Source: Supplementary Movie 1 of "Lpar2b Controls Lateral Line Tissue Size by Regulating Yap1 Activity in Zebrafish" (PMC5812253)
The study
The authors ask what the LPA receptor Lpar2b does in the zebrafish posterior lateral line, a sensory system made of organs called neuromasts that arise from a group of about 100 cells, the posterior lateral line primordium. They inject morpholinos (MO) at the 1-2 cell stage and compare embryos.

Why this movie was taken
It is the control for a companion movie of an lpar2b MO embryo. A live, anaesthetised Tg(-8.0cldnb:lynEGFP) embryo injected with control MO is filmed by epifluorescence from about 30 to 36 hpf. Membrane-bound EGFP (shown in grey) marks cells of the primordium and neuromasts. The paper does not name the second bright band along the lower edge. Single panel; the printed clock runs from 0 to 388 min over 98 frames, so about 4 min per frame if evenly spaced. No scale bar is visible.

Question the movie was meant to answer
How do the labelled primordium and neuromasts behave over this period in a control embryo, in position, speed, shape and number?

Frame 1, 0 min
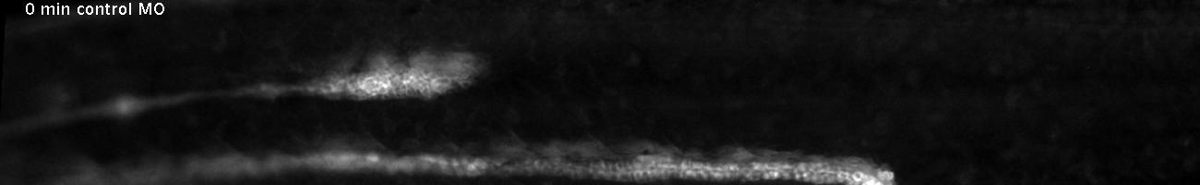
The posterior lateral line primordium is partway through its journey down the trunk, a cohesive group of lynEGFP-outlined cells with unlabelled flank still ahead of its tip. From other work, its leading cells follow Cxcl12a along the horizontal myoseptum using Cxcr4b, while Cxcr7b, expressed in the rear (PMC1847803), removes the ligand, so the group makes its own gradient and keeps heading tailward. Wnt signalling keeps leading cells progenitor-like; Fgf signalling organises trailing cells into rosettes that are left behind as neuromasts, joined by a chain of interneuromast cells.

Here the primordium is elongated and trails a thin, continuous labelled strand toward the head, which fits interneuromast cells already laid down. One small swelling on that strand is probably a deposited neuromast, though it is too blurred to show rosette structure; a looser thickening lies closer behind the group. The hazy mass overlapping the group dorsally and just ahead of its crisp cells is probably the opposite flank's primordium, seen out of focus through the trunk.

The ventral band is probably the pronephric duct, which also expresses this transgene; its abrupt caudal end would then mark the cloaca, a useful fixed landmark.

With Lpar2b intact, this embryo sets the baseline for migration speed, group shape and neuromast deposition against which the knockdown is judged.

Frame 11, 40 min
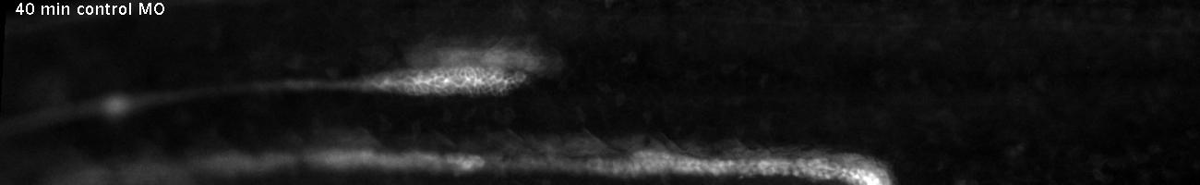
The primordium migrates tailward as one cohesive group, advancing steadily by roughly a third of its length in 40 min while the pronephric end stays almost in place. Its front and rear advance together, so this is translocation rather than stretching of the tip. That fits chemokine-guided leaders mechanically coupled to followers through cell-cell adhesion, although neither guidance nor force is visible here.

The tapering rear keeps feeding cells into the strand, which lengthens between the primordium and the swelling left behind. That swelling does not follow, supporting its identity as a deposited neuromast. The loose thickening on the strand does follow, covering about two-thirds of the group's distance, so cells that have entered the strand either keep some motility or are pulled along. No new neuromast separates; the next is probably still maturing inside the trailing group.

The opposite flank's primordium, a separate unfocused shape dorsal to and ahead of the crisp cells, advances too, slightly farther than this one.

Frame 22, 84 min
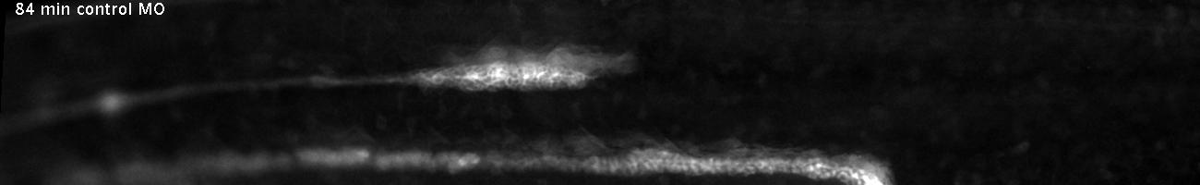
The primordium keeps migrating tailward at a near-steady pace, its front covering a little over a third of the group's length in 44 min while the neuromast left behind and the pronephric end stay put. The rear follows by a somewhat smaller distance, so the group may be lengthening slightly, though its tapering rear has no sharp edge. The opposite flank's primordium, out of focus, covers about 30% more ground and widens its lead, so the two sides probably migrate independently.

Within the group, small bright membrane foci become clearer along its midline from about 64 min. They keep their order and travel with the cells, so they are probably apically constricted centres of forming rosettes, which in other work are built by Fgf signalling; overlapping membranes cannot be excluded. At 80-84 min the leading cells briefly end in a fine point, possibly a protrusion.

No neuromast separates. The rear instead leaves more thin strand, probably interneuromast cells. The loose thickening on that strand now covers only about a third of the group's distance, so strand cells seem to slow gradually after leaving the group.

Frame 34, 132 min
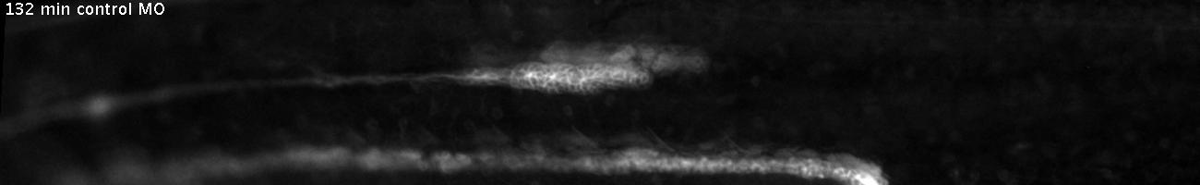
The primordium keeps migrating tailward at an almost steady pace, its front covering a little over a third of the group's length in 48 min. Its trailing end is now pinching off: a slender neck of labelled cells draws out behind the compact body, most clearly from 116 min. A bright midline focus sits in this neck, one that has trailed the group from early on, and it now falls slightly behind the next focus in the body. The neck is therefore probably an elongated nascent cluster rather than only interneuromast chain, but it is not rounded and remains broadly joined to the body. The compact body is no longer than before, so the slight lengthening I suggested did not continue.

The leading end becomes blunt and packed with crisp cell outlines; the fine point at 84 min did not persist and is weak evidence for a protrusion.

The opposite flank's primordium stays ahead and gains slightly. It looks lobed near its front partly because a narrow dark line stays with the trunk tissue as its cells pass, probably a shadow of overlying muscle or a somite boundary rather than a split between clusters.

The deposited neuromast and skin cells toward the head shift headward while skin nearer the tail does not, so the trunk is probably lengthening.

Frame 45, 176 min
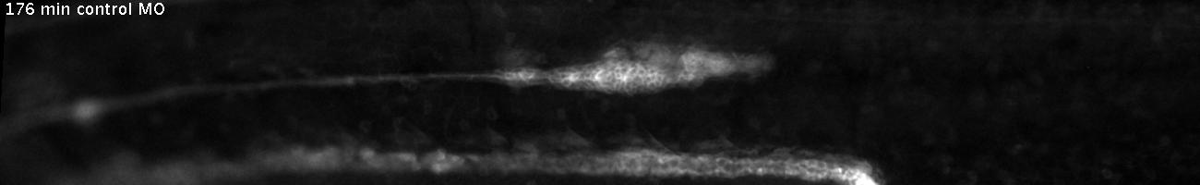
The primordium keeps migrating tailward, but less evenly than before. Its leading cells barely advance between about 140 and 152 min, then push forward, and the blunt front narrows into a wedge of crisp cells by 176 min. The longer blurred tip beyond that wedge belongs to the opposite primordium. The front still gains nearly 40% of the body's length overall, so this is probably a brief lag and catch-up within a coupled group.

At the rear, the neck has become a small cluster around its bright focus, joined to the body by a thinner bridge. Since about 152 min it has covered less than a third of the front's distance, so trailing cells are probably slowing ahead of deposition; in other work too, deposition follows progressive slowing of a trailing group of about 20 cells (PMC1847803). It could become a neuromast, but it is not yet detached and shows no clear rosette.

Just dorsal to it, a blurred swelling emerges and only creeps while the opposite primordium moves on. This is probably a neuromast being deposited on the far flank.

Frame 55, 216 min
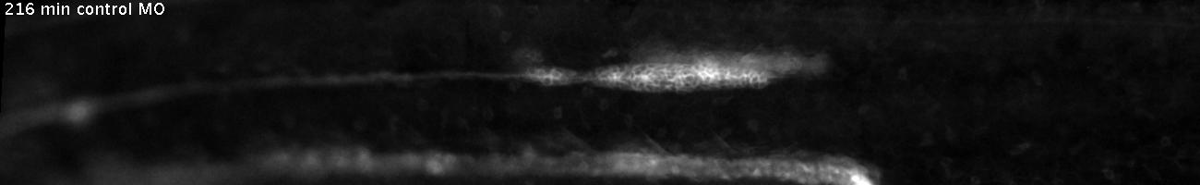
The primordium is separating from the trailing cluster while its main body keeps migrating tailward. The body's front gains about 40% of its length in 40 min, its fastest stretch so far, without an obvious stall. The cluster advances about half as far and slows most after 204 min, so the bridge between them thins and lengthens. The cluster also becomes shorter and more compact, and from about 204 min two or three rounded cell outlines flank its bright centre, an arrangement that fits a rosette. This strengthens the case for a nascent neuromast over simple interneuromast chain. Its cells have probably lost much of their drive to migrate while still adhering to one another, but the bridge persists, so deposition is incomplete.

The body becomes slimmer and slightly longer as its front outpaces its rear, perhaps because cells rearrange after the trailing ones are shed; sharper focus may exaggerate this.

The blurred far-flank swelling stays beside the cluster, slightly headward of it, as the opposite primordium moves on, so both sides are probably depositing at similar trunk levels.

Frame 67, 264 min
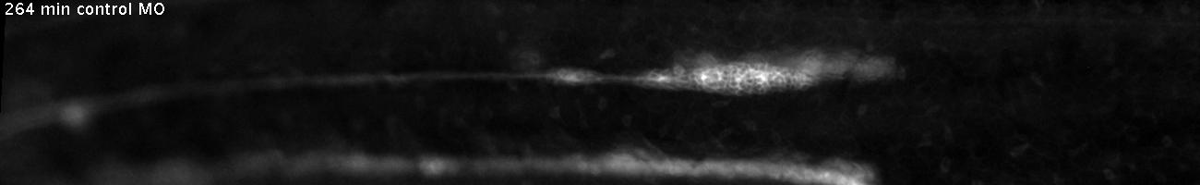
The primordium keeps migrating tailward, but more slowly: its crisp front gains about a quarter of the body's length in 48 min, with most of that after 240 min. The opposite primordium advances farther and extends its lead, its tip passing the level of the pronephric end by about 256 min, so the two sides now differ in pace.

The trailing cluster still creeps tailward, at less than half the front's speed, while the bridge to the body roughly doubles in length. It has drifted past the stationary far-flank swelling, so its cells are probably being pulled through the bridge or retain some motility, and deposition remains incomplete.

The main body thickens in its middle while its rear draws into a taper, so the slimming I noted at 216 min did not persist. Its blunt front narrows, perhaps as leading cells intercalate. A dip deepens between two blurred lobes of the opposite primordium, possibly an early sign of its next cluster lagging, though overlying muscle distorts it.

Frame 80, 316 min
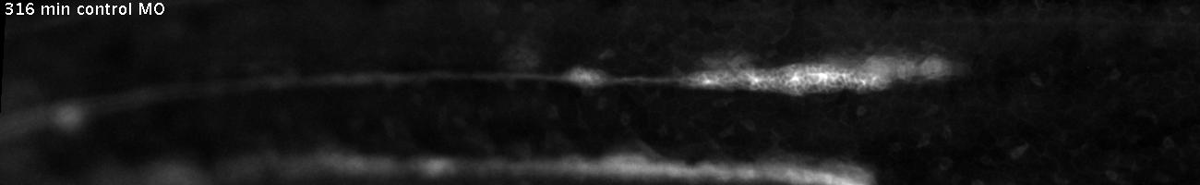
The primordium migrates tailward faster again, its crisp front gaining roughly 40% of the body's length in 52 min and passing the level of the pronephric end by about 308-316 min. Its rear gains less, so the body becomes longer and slimmer. Several bright membrane foci now lie spaced along it. The rearmost have kept their order and travelled with the group since early in its migration, which fits centres of rosettes maturing in series better than chance overlap of membranes, although no apical centre is resolved. The gap between the rear two widens slightly as the rearmost lags.

The trailing cluster shifts slightly tailward until about 300 min, then nearly stops and rounds up while the bridge keeps thinning and lengthening. It now looks like a neuromast being deposited, with the bridge probably becoming interneuromast chain; its cells have probably lost most of their migratory drive.

The opposite primordium now advances at a similar rate, so its growing lead at 264 min was temporary. Its blurred rear lobe moves less than half as far as its tip, strengthening the idea that a next cluster is lagging there.

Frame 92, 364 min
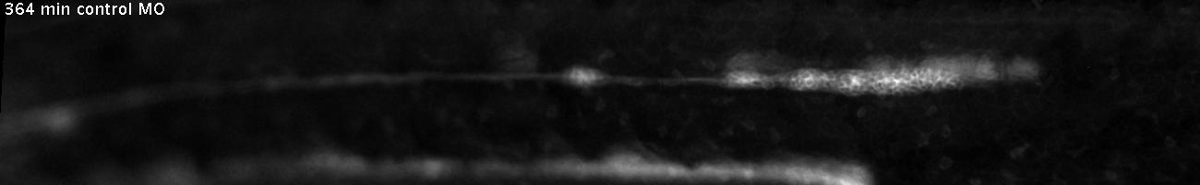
The primordium is beginning to release a second trailing cluster while its main body migrates on, the front gaining over a third of the 316 min body length in 48 min. A constriction opens near the rear by about 340 min. The cells behind it then advance less than half as far as the front, slowing most after 348 min, so the gap widens to a short bridge. The cluster is centred on the bright focus that had been rearmost in the body, which supports that focus as a rosette centre. These cells have probably lost migratory drive as their rosette matured, but they remain attached and deposition is incomplete. Shedding them leaves the main body shorter; bright foci along it could be further rosettes.

The first trailing cluster now stays put beside a longer bridge, strengthening its identity as a deposited neuromast. The new cluster lies less than one former body length beyond it, much closer than the previous interval, though it is still creeping.

The opposite primordium's rear lobe also nearly stops beside the new cluster as its tip advances, so both flanks are probably depositing at similar levels again.

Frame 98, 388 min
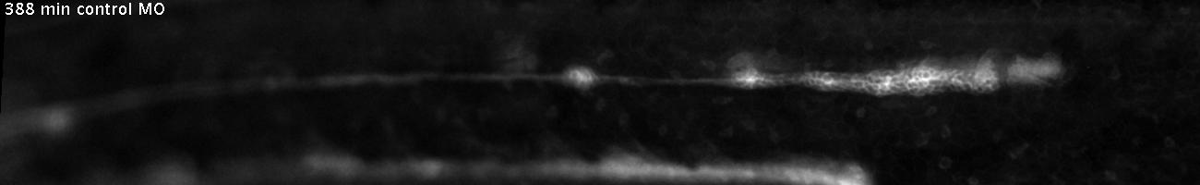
The primordium keeps migrating tailward while the second trailing cluster settles toward deposition. Its crisp leading cells gain roughly a fifth of the body's length in 24 min, close to the earlier pace, although overlap with the opposite primordium makes the starting front uncertain. The cluster creeps only slightly, becoming more compact with a brighter centre, as its bridge thins and lengthens. This fits a maturing neuromast losing migratory drive, but it is still attached. The body's rear lags behind its front and tapers, and its rearmost focus advances only about half as far as the leading cells, so trailing cells are probably stretching into the next bridge.

The opposite primordium keeps advancing, more slowly over the last 8 min, too briefly to call a stall. The dark gap across it stays fixed as its cells move past, so it is probably shadowing by intervening tissue, such as a somite boundary, rather than a split in the group.

The control baseline is therefore sustained collective migration, one neuromast already present, one newly deposited, and another nearly released.

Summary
The posterior lateral line primordium migrates tailward as one coupled group, leaving sense-organ precursors joined by a thin strand. From other work, Cxcl12a signalling guides it, Wnt maintains its leading cells, and Fgf organises trailing cells into rosettes; none of these signals is visible here. From 0 to about 110 min it advances steadily and feeds strand, probably interneuromast cells, while the neuromast already present stays behind. A trailing cluster begins to pinch off from about 116 min, slows from about 152 min and most after 204 min, draws out a bridge by 216 min, and nearly stops and rounds up after 300 min. The main body continues, passing the pronephric end (probably the cloaca) at about 308-316 min. A second constriction opens by 340 min, and by 388 min that cluster has compacted but remains attached. Deposition is therefore gradual: trailing cells probably lose migratory drive while adhesion still links them to the body. Bright membrane foci at the centres of both clusters can be followed back to the early primordium, so both were probably patterned hours before release. A blurred second primordium, probably on the opposite flank, behaves similarly.

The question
The movie answers this clearly for position, and partly for the rest. The primordium's front advances roughly 3.3 starting body lengths in 388 min, about half a length per hour, with brief lags (140-152 min and before 240 min). Absolute speed needs a scale. The body repeatedly lengthens, then shortens as it sheds cells (longest near 216, 316 and 388 min). Counts on the focused side are one neuromast at 0 min, a newly deposited one by 316-388 min, and a third nearly released at 388 min. Foci probably mark rosette centres, but apical structure, cell number and proliferation are not resolved. One control embryo cannot show variability or Lpar2b's role.

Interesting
The two future neuromast centres start about one-fifth of a body length apart and end more than five times farther apart, because the rear one stops first while the other is carried on. Final spacing may thus reflect the delay between stops multiplied by migration speed. At 388 min this interval is still only about one-third of the previous one. The separation is clear, its cause is not. Tracking rosettes with an apical marker in many embryos, with and without mild Fgf inhibition, would test this.

The first cluster creeps tailward for over two hours while its bridge stretches, then stops; cells in the strand likewise slow gradually after leaving the group. The bridge may pull the cluster, or its cells may lose motility slowly. The creep is clear, the mechanism a guess. Laser-cutting the bridge would distinguish these: a pulled cluster should stop or recoil.

Both flanks probably deposit at similar trunk levels, although the opposite primordium leads throughout; its first swelling lies slightly headward of the focused cluster. Local trunk cues or similar internal timing could explain this. Confidence is low because that side is blurred and a tilted view could offset the two flanks. Two-sided light-sheet imaging, then delaying one primordium by partial ablation, would show whether deposition follows position or time.

